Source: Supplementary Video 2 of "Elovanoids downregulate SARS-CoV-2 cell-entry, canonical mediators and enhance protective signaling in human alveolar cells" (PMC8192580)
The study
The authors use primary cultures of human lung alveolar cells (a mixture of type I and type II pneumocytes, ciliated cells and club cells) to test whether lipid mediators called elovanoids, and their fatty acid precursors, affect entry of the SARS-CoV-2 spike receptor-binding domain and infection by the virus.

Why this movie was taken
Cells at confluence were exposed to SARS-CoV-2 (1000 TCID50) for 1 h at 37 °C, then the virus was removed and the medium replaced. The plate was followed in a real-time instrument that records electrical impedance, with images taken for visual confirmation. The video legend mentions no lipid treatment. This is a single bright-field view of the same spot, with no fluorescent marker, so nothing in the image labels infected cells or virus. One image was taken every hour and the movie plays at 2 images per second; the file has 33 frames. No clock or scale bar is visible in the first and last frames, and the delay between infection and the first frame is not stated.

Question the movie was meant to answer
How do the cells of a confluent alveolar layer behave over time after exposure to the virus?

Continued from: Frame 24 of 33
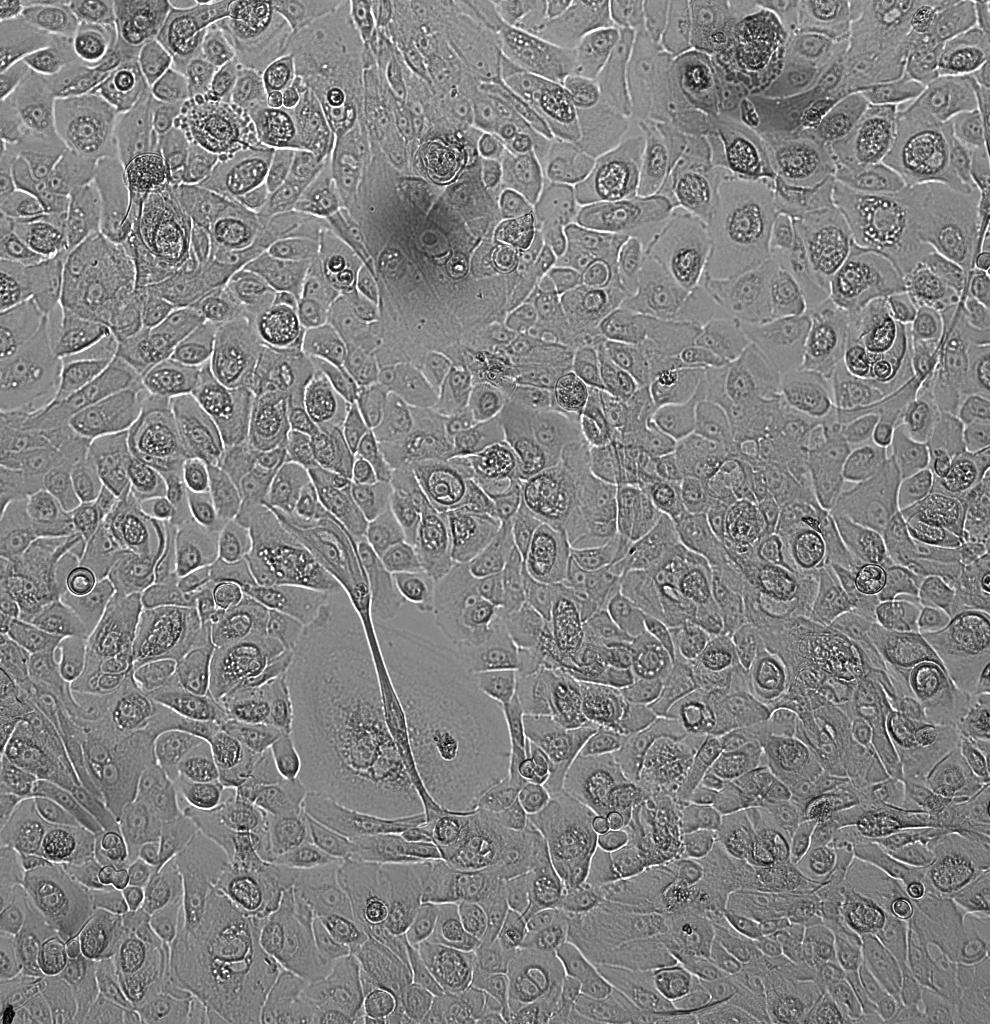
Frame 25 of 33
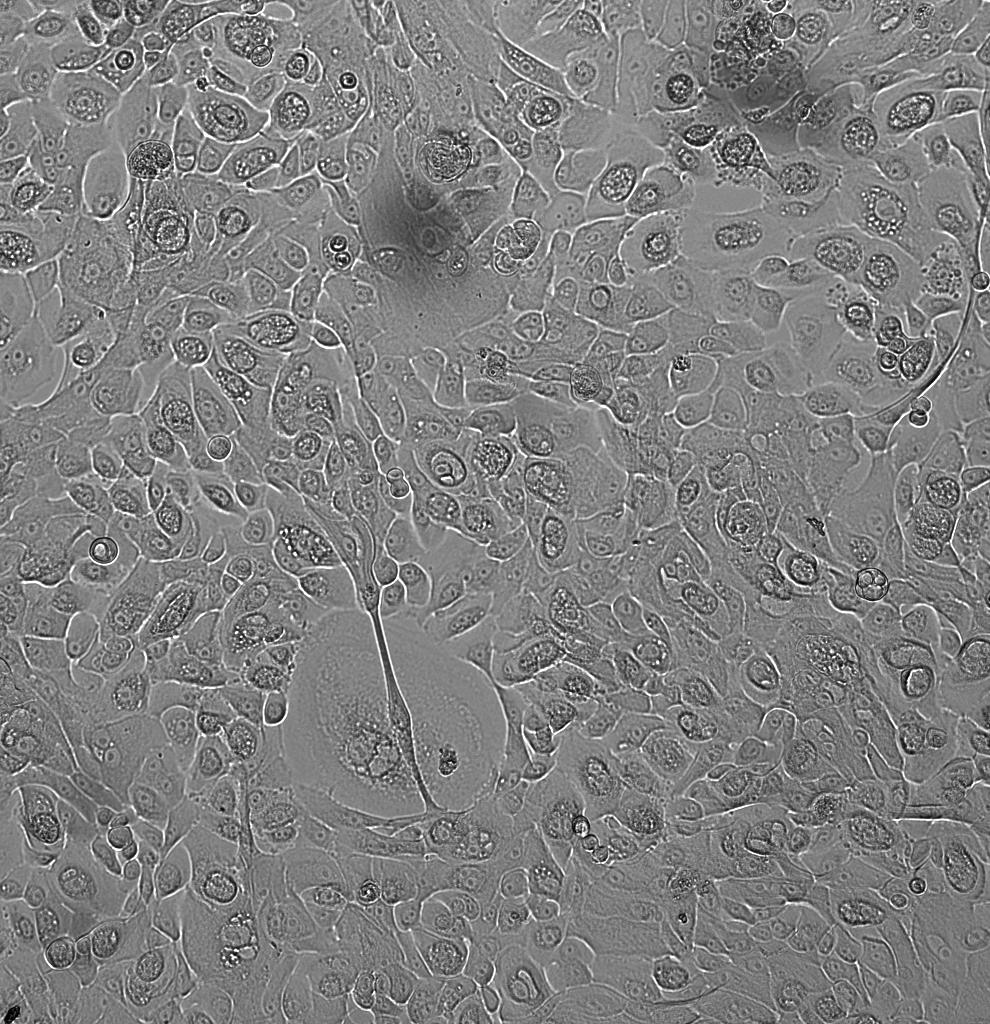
Contraction has probably opened a small hole in the sheet. In the close-up, a compact granular cell below the upper-right shaded patch becomes heavily beaded, and a smooth, featureless lens appears between it and the broad granular cell beneath. Beads trailing from its edge fit retraction that tore or stretched an adhesion, exposing substrate, though a very thin cell margin could look similar. Nearby, the group of dark cells that shared a clear margin draws into a tight cluster of spheres, while the slender strand beside it bows more strongly.

The large granular cell at the shaded patch is now a loose mass of dark spheres. Breakup is plausible, but earlier sphere clusters recovered; the strongly beaded cell toward the upper left has again given way to a broad, smooth-edged one.

Equal touching spheres appear beyond the bowed strand and above the giant cell, suggesting late division. The giant cell holds its disc and the granular cap stays, so detachment is not shown. Infection remains unidentifiable.

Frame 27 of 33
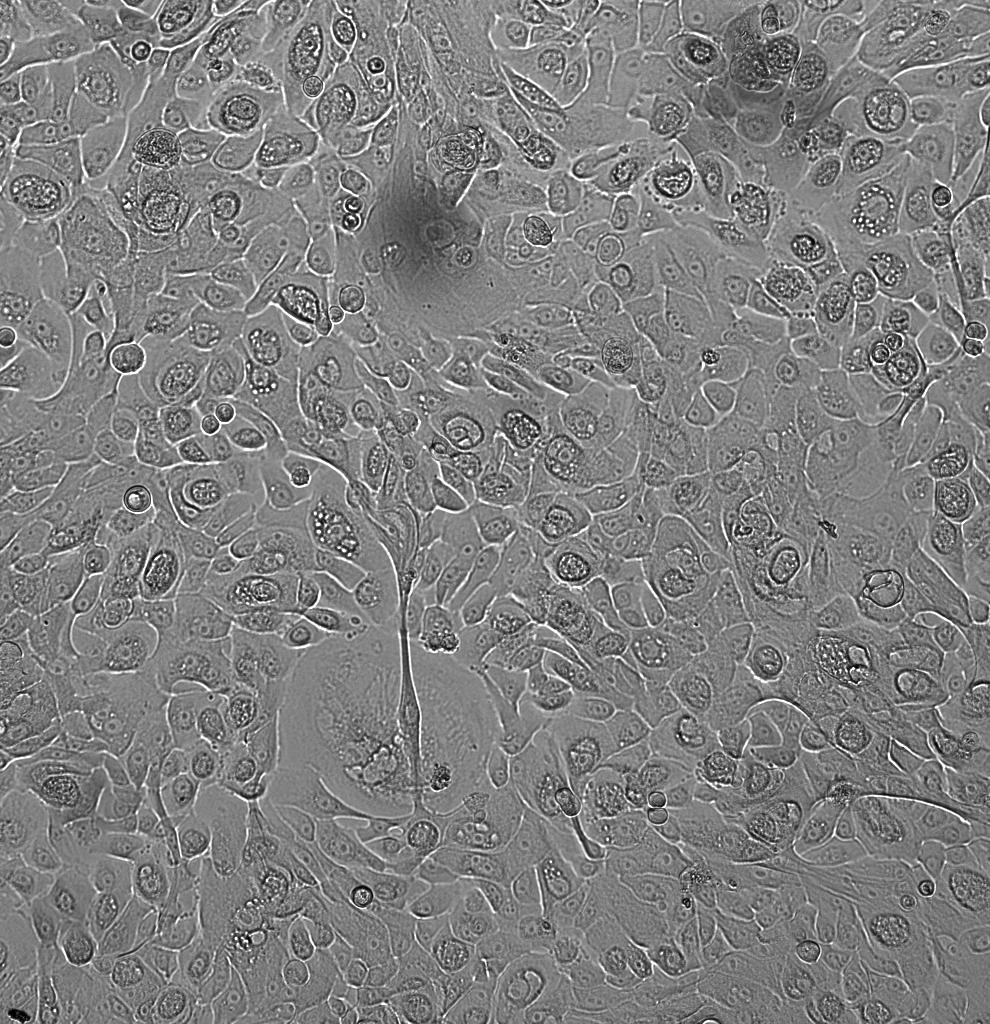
The sheet seals the small opening I suggested an hour after it appeared. The beaded cell above it develops larger blebs and the broad granular cell below stretches alongside, then small cells occupy the area. Spreading and crawling neighbours probably closed it, or a thin margin was all that had retracted. Two nearby granular cells become beaded by the second hour while the first loses its largest blebs, so contraction is still being traded between neighbours. The dark spheres at the upper-right shaded patch give way to intact-looking granular cells, which argues against the breakup I called plausible.

Division probably continues. Left of and above the giant cell, and again to its lower right, a smooth round cell becomes two equal spheres within an hour; the upper pair then separates slightly, as expected after cytokinesis, though neither pair has flattened.

The bowed strand shortens and loses its long arc, probably because an anchorage released. The giant cell stays spread, but coarse clear vacuoles now crowd its nucleus and ripples and streaks cross its thin margin, possibly early signs of stress or of changing tension and adhesion. A lumpy cell lies where a smooth round one sat at its upper border. Infection remains unidentifiable.

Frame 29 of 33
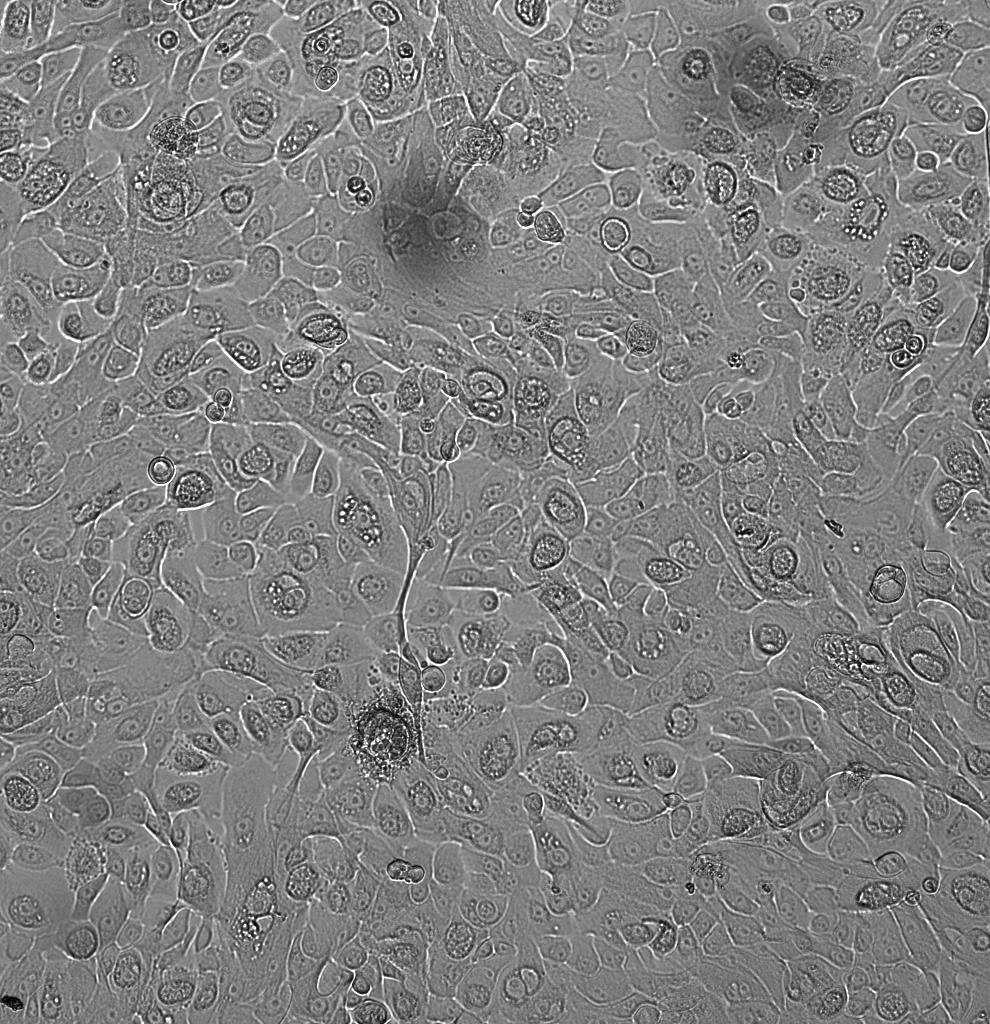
The giant cell, spread across this part of the sheet since the start, collapses within an hour, and its neighbours take over the ground it covered. Its thin disc is withdrawn into a dense granular ball with a ragged, beaded rim. Such abrupt retraction probably reflects actomyosin contraction as substrate adhesions release, and it leaves smooth, apparently bare areas into which spindle-shaped cells reach. The dark body stays almost where it was and now lies beside the ball rather than inside it, so it was more likely on or under the margin than fully engulfed. By the second hour, small polygonal cells fill most of that territory, too fast for division alone, so spreading and crawling probably closed it.

The giant cell's fate is open. A rounded inner compartment becomes distinct and its halo of beads widens, which could be blebbing in death or retraction remnants; smaller granular cells here have recovered from similar states. The cell strung across it survives. Scattered beads beside that strand may be retraction remnants or debris.

The equal pair above and left still has not flattened and now overlaps, weakening my division reading there. Viral injury could cause this collapse, but infection remains unidentifiable.

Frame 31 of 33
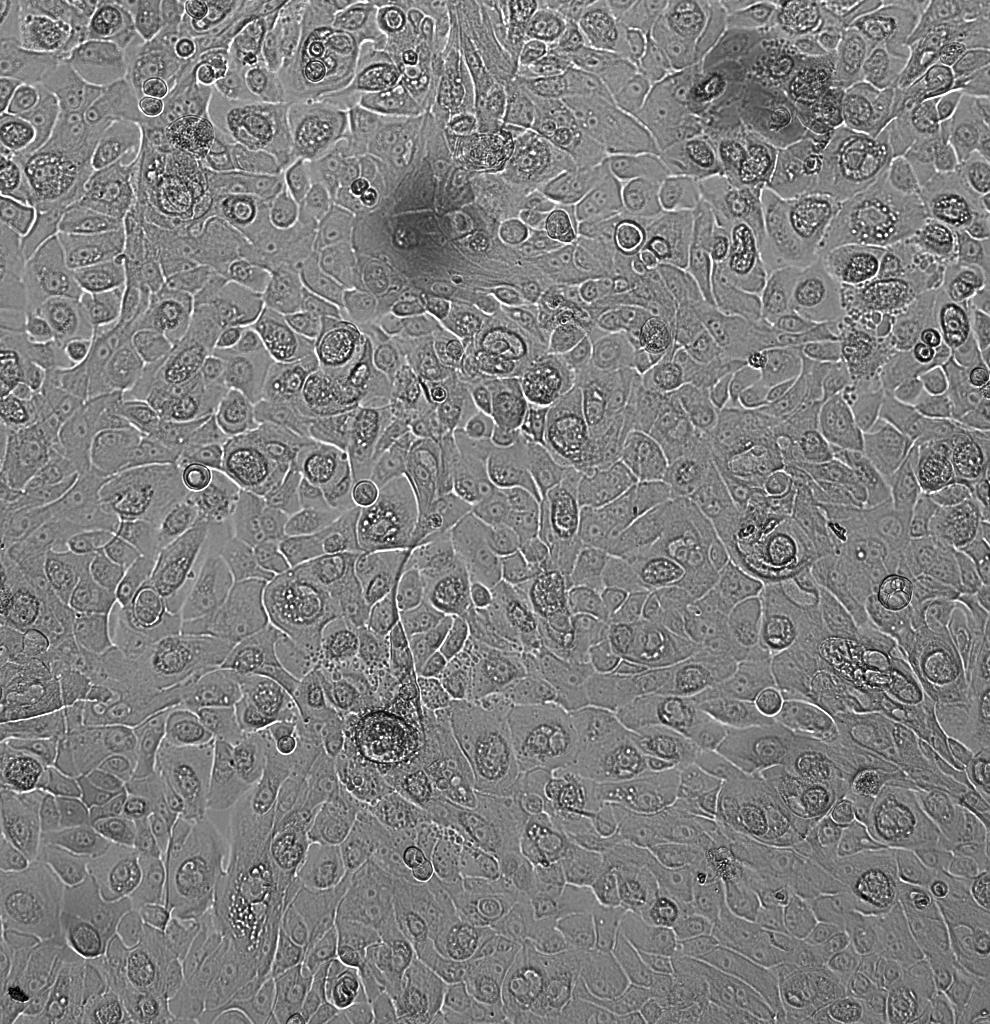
The giant cell's contraction has not reversed three hours after the ball was first seen. Its body stays a dense granular ball, now with a smoother, sharper rim, while its beads move from a tight fringe into a wide halo lying among and over neighbouring cells. The beads could be shed blebs or retraction remnants dispersing as death proceeds. They could also mark the edge of a thin margin creeping outward again, as in smaller cells that recovered, but no continuous new border is visible, so its fate stays open.

Neighbours keep the territory occupied, with small polygonal cells packed around the ball and along the strand. The strand thins and straightens but still spans them, probably under tension.

Elsewhere the beading cycle continues: fringed cells at lower left and lower right of the giant cell lose much of their fringes, while others become beaded below the upper-right shaded patch. The unflattened pair above and left is no longer identifiable, leaving its division unproven. The collapse remains local, and infection remains unidentifiable.

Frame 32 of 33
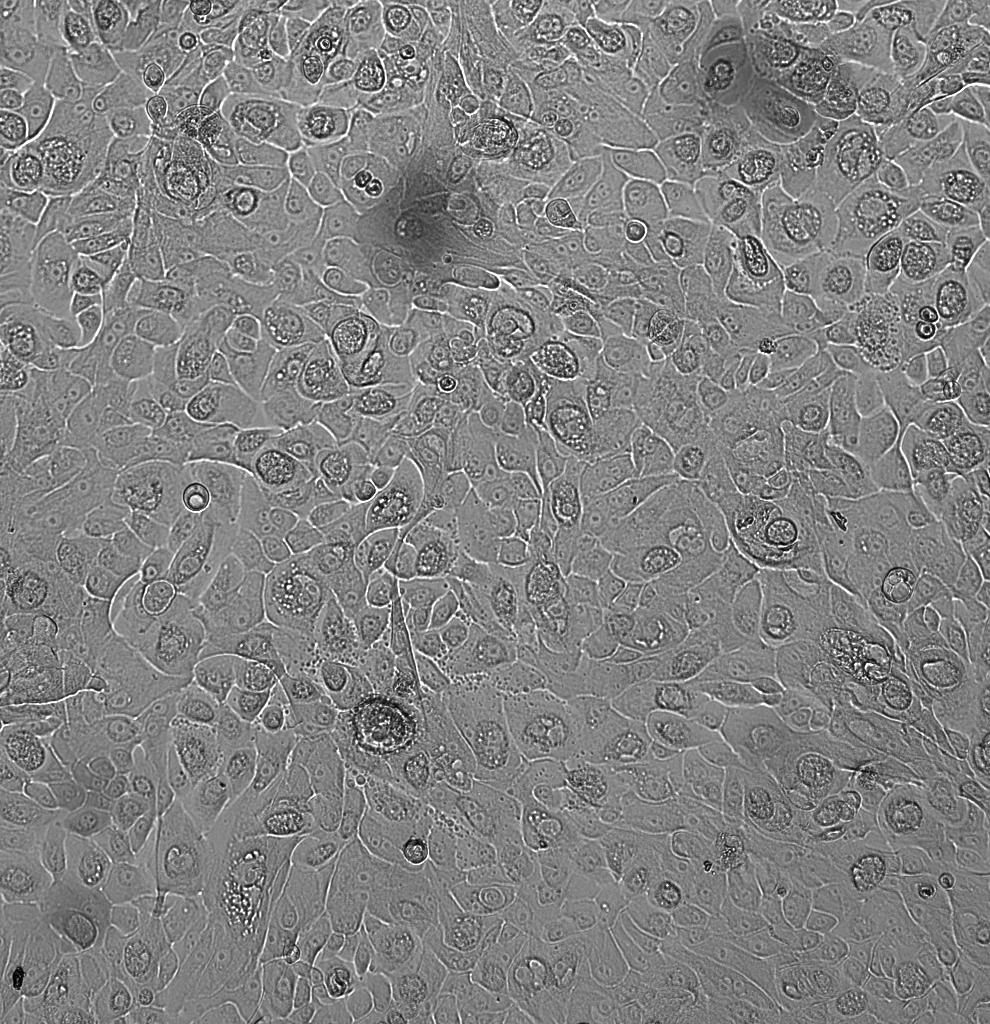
The granular cells are trading contraction again below the upper-right shaded patch, now with a clear contrast between neighbours. In the close-up, a stacked pair bordered by beads and larger spheres becomes two compact cells with smooth, closed borders. The mottled cell below them becomes a larger oval field of fine beads around its granular body. Another cell, to the left, condenses to a sharp dark oval, leaving beads in its clear margin. That fits a contracting cell body leaving retraction remnants behind, and recovery next door again argues that beading alone does not mean death.

Two touching dark spheres nearby keep their form and move with their neighbours, so they are more likely persistent debris or condensed cells than fresh daughters.

The giant cell remains a dense ball four hours after it was first seen collapsed. Its scattered beads persist without a continuous new border, which weakens recovery but does not prove death. Small cells still cover its former ground, and infection remains unidentifiable.

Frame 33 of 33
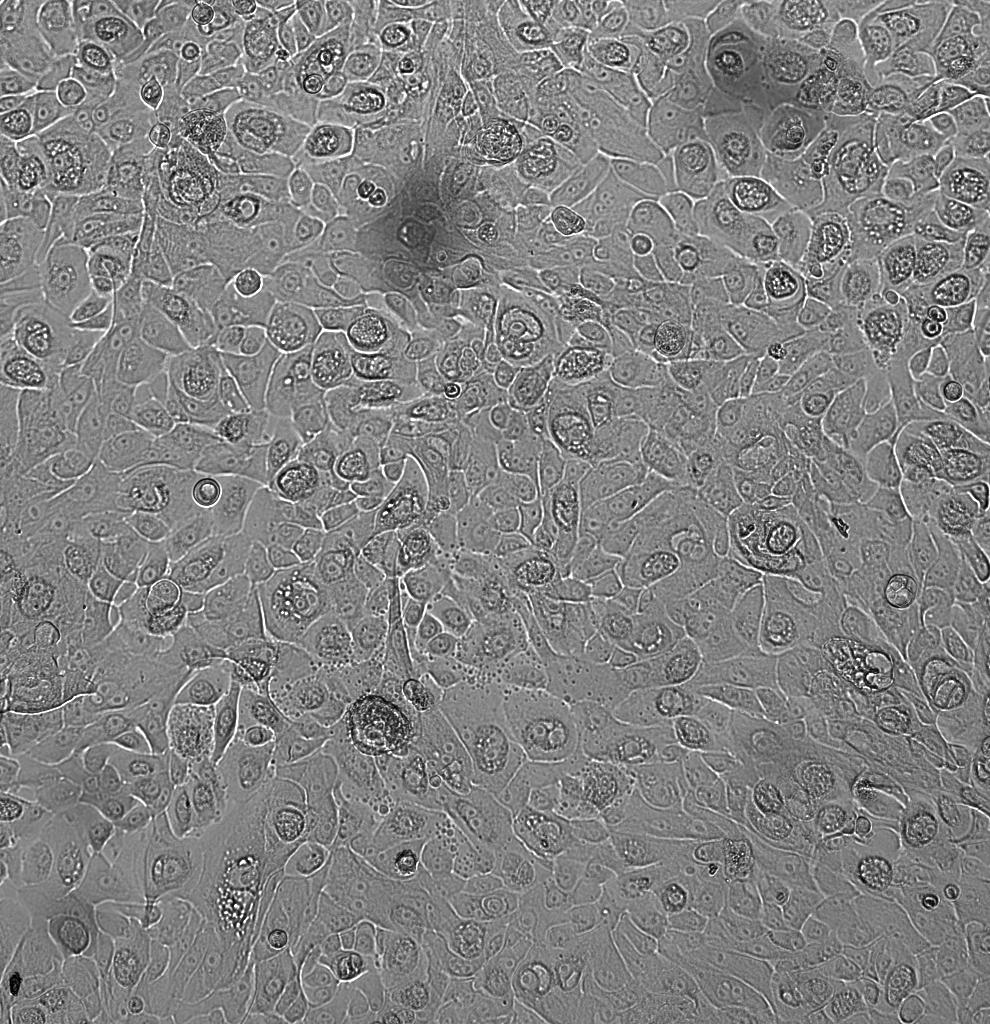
The granular cells pass contraction on once more below the upper-right shaded patch. In the close-up, the oval field of fine beads draws into a compact granular body with a narrow fringe and a short beaded tail, so that cell was probably still pulling in rather than breaking up. The dark oval to its left loses the beads from its margin and sits within a smooth, closed border, while a broad granular cell above them probably becomes the newly ringed one. Neighbours are again in opposite phases, as expected from local changes in actomyosin tension and adhesion.

The giant cell remains a dense ball five hours after it was first seen collapsed, its beads scattered over neighbours without a new margin. Death now seems more likely than recovery, though unproven. The strand is shorter and broader and ends beside the ball instead of reaching past it, so its lower anchorage has probably let go.

After 32 hours the layer is still largely confluent, with scattered losses but no spreading lesion. That shows resilience in this field; it cannot show whether cells are infected or what impedance did.

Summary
The alveolar sheet keeps cover by movement, reversible contraction and division, as scattered cells are lost. Small cells crawl, stretch and exchange neighbours throughout the 32 h; neighbourhoods that could be matched shift roughly twice as far per hour from about hour 8 to hour 26 as before or after, although few could be matched. Actomyosin tension and remodelled adhesions probably drive this. From hour 9, large granular cells pull in, leaving fringes of beads, then respread, often within 1–2 h. Several beaded cells that looked like dying ones recovered. Division is well supported: a figure-eight cell at hour 5, a round cell that splits and flattens at hours 9–12, and a round cell with a central band at hour 21 that becomes two spheres and then two flat cells by hour 23. Other round pairs never flattened, and some condensed bodies persist, so some death is likely.

The giant cell was present from the start. It probably withdrew one side of its margin at hours 20–21, respread within the next hour, then collapsed into a granular ball by hour 27. Small cells occupied most of its territory by hour 28. The ball had not respread by hour 32, so death is likelier than recovery. Suspected small openings elsewhere, at hours 17–19 and hour 24, also closed.

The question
The movie answers this partly. After exposure, this field stays mobile, attached and largely confluent, while losses remain scattered and small openings close. Frames 1, 13 and 33 show persistent cover; frames 10–12 and 18–22 show reversible contraction; frames 18–27 show repair of small openings; frames 27–33 show the giant cell's collapse and replacement. I saw no spreading lesion or general detachment. The authors' legend describes infected cells here lifting at about 29–30 h, after debris settled on them, with quick cover by neighbours and unchanged impedance; the images show the collapse and cover, but not infection or impedance. The authors' other movie, of unexposed cells given lipids, shows similar granular cells becoming beaded and smooth again, so beading is not specific to the virus. The movie cannot say which behaviours the virus causes: there is no matched untreated control, no label for infected cells, one field, and an unknown start time. Morphology alone cannot tell bare substrate from a very thin margin, or show junction tightness or whether intact cells are infected.

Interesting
1. Granular cells alternate between beaded contraction and spreading, with neighbours often in opposite phases (frames 10–12, 18–22, 32–33). This could mean pulses of RhoA and myosin activity passed mechanically between cells. I am confident of the reversibility, which also occurs without virus in the lipid movie, but not of coupling. Test with minute-scale imaging of F-actin, calcium and caspase reporters, with ROCK inhibition, in infected and mock cultures.

2. The giant cell collapses within an hour and neighbours replace it almost as quickly. Coarse vacuoles and a rippled margin precede this (frames 26–27). It could be a polyploid, senescent or fused cell losing adhesion; its presence in frame 1 argues against fusion during the movie. The collapse is clear, its cause unknown. Test with nuclear and membrane labels, viral antigen, paxillin and caspase reporters.

3. A dark body at the giant cell's edge later lies well inside its outline and shifts toward the nucleus (frames 4–24), yet remains outside the ball when the cell collapses (frame 28). This favours debris on or under the margin over full engulfment; confidence is moderate. Test with confocal sections, a pH-sensitive corpse dye and LAMP1.

